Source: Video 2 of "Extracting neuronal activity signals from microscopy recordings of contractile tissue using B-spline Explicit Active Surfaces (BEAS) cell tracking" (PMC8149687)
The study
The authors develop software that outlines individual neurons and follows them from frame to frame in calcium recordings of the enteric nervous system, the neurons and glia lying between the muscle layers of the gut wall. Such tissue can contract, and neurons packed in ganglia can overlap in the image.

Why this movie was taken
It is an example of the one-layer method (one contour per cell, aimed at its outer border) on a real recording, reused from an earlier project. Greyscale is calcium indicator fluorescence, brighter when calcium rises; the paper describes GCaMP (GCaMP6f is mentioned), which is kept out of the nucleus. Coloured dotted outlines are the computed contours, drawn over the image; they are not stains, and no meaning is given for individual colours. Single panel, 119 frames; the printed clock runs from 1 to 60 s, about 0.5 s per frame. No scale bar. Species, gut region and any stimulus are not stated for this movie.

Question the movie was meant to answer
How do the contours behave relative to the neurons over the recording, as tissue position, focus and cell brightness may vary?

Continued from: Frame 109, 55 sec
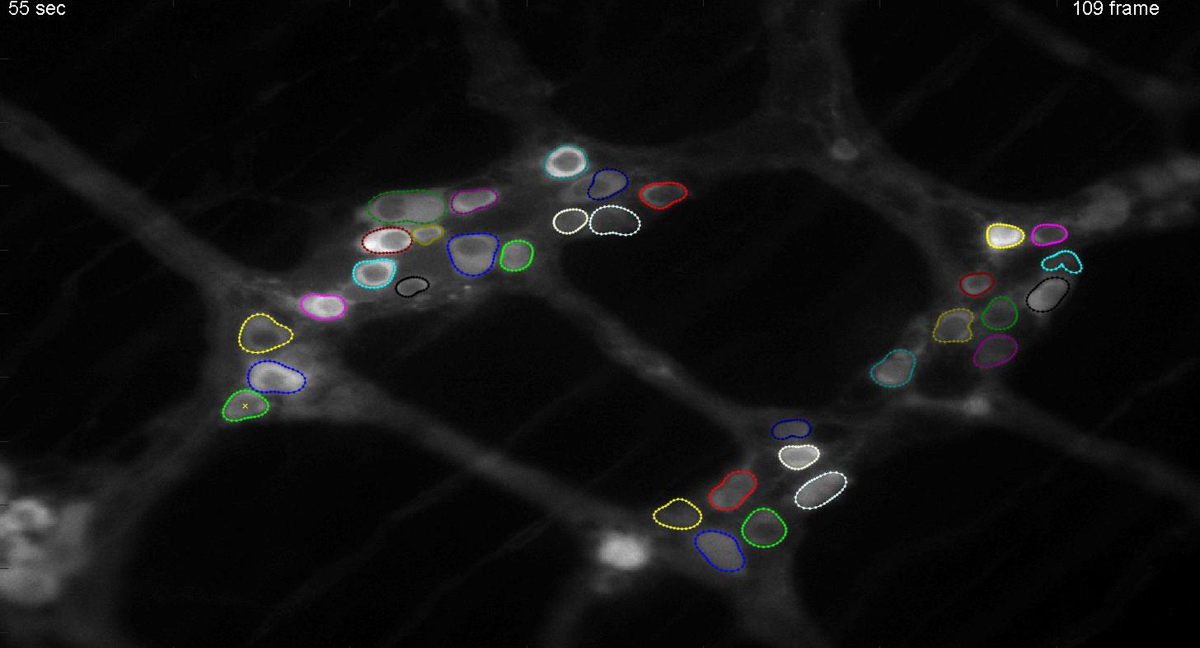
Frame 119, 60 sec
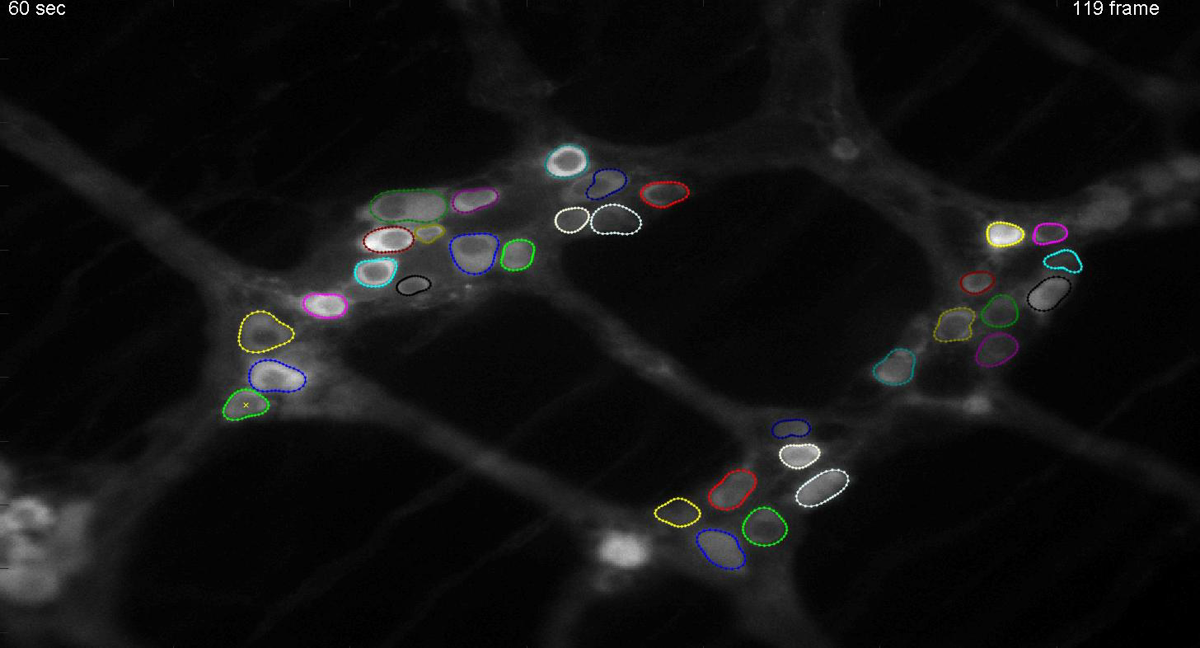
The enteric neurons end the recording without a clear new calcium transient. The active cells of the upper-left, right, lower and lower-left ganglia remain bright, with dark nuclei still visible in several, while most dim neighbours stay dim. Cells that rose from about clock 13–17 sec have therefore kept most of their rise for over half a minute, so they probably still have sustained drive.

The ganglia creep by only a few hundredths of a cell width, and further deformation of the mesh is now about a tenth of a per cent, so the slow movement that began after the calcium rise has almost stopped.

The dim right-ganglion neuron's V-shaped outline opens within about a second and stays shallower, without the cell brightening, so even this long-lasting misfit was partly recoverable. Meanwhile, an outline in the upper ganglion pinches inward. Over the minute, the contours kept to their neurons through drift, slight deformation and the brief depth shift, but edges were less reliable, especially for dim or overlapping cells.

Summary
Enteric neurons, probably myenteric, lie in linked ganglia whose firing and synaptic input raise calcium and, in the gut generally, control nearby muscle. Until about 10 sec the plexus was quiet apart from a few steadily bright cells. At about 10–12 sec it shifted in depth for some 1.5 sec, through tissue movement or refocusing. From about 13–17 sec neurons in every ganglion brightened together, reaching up to three to four times their starting level by about 24 sec, and they kept most of this rise to 60 sec. More than half of the cells followed rose by a fifth or more; others stayed flat. Sustained firing or slow synaptic excitation, which can last 10 sec to minutes in enteric neurons (PMC9232139), would fit. Because the display is rescaled to its brightest cell, only brightness relative to the neuropil is meaningful: on that basis the early-bright cells beside the mid-field strand and at the upper-left ganglion's lower tip had lost only about a quarter and an eighth by the end. Lower structures also came into better focus by 27 sec and softened again later, so depth contributes to some differences. The mesh crept one way, turned back at about 20–24 sec, then moved two-thirds to one cell width by 60 sec, stretching about 1.5% along one axis and shortening about 2% across it. No focal contraction was seen.

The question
The movie answers it partly. Position tracking is convincing: contours stayed with their neurons through drift, slight deformation, the depth shift and brightening (compare 1, 27 and 60 sec). Border accuracy is weaker. Outlines fit bright cells closely, but the heart-shaped one in the upper-left ganglion was folded at 12 sec and full at 27 sec, while a fading right-ganglion cell's outline was V-shaped at 47 sec and more open at 60 sec. A small notched outline became oval once its neuron brightened (12 versus 27 sec). One large outline lengthened after 27 sec over a bright area already present, perhaps a second neuron, and another in the upper ganglion ended by leaving out part of the area it first enclosed. Without independent outlines or signal traces, error cannot be measured, and strong contraction was not tested.

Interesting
Neurons in separate ganglia left baseline within about three seconds of each other, about three seconds after the depth shift. I am fairly sure of the shared rise but unsure of its trigger. Most stretch-sensitive neurons in mouse ganglia fire only briefly during deformation, although some in the colon keep firing (PMC3388088), so a brief push alone would not easily explain a 40-sec plateau. An agent reaching all cells, or slow network excitation, are alternatives. Repeated controlled stretch and sham solution changes, with and without tetrodotoxin or synaptic blockers, and with refocusing alone as a control, would test this.

A few neurons faded relative to the neuropil while most rose, perhaps through inhibition, adaptation or recovery from earlier activity. Confidence is low, because refocusing, bleaching or rising neuropil signal could contribute. Volumetric imaging on a fixed intensity scale with a calcium-insensitive reference marker would separate these, and electrical recording would show whether firing fell.

The drift reversed, and the sheet began to stretch one way and shorten the other, several seconds after the neurons became active. Muscle may have changed tone under neural control, but slow settling of the preparation is also plausible, so confidence is low to moderate. Simultaneous muscle-tension recording, with and without the muscle calcium-channel blocker nifedipine, could distinguish them.

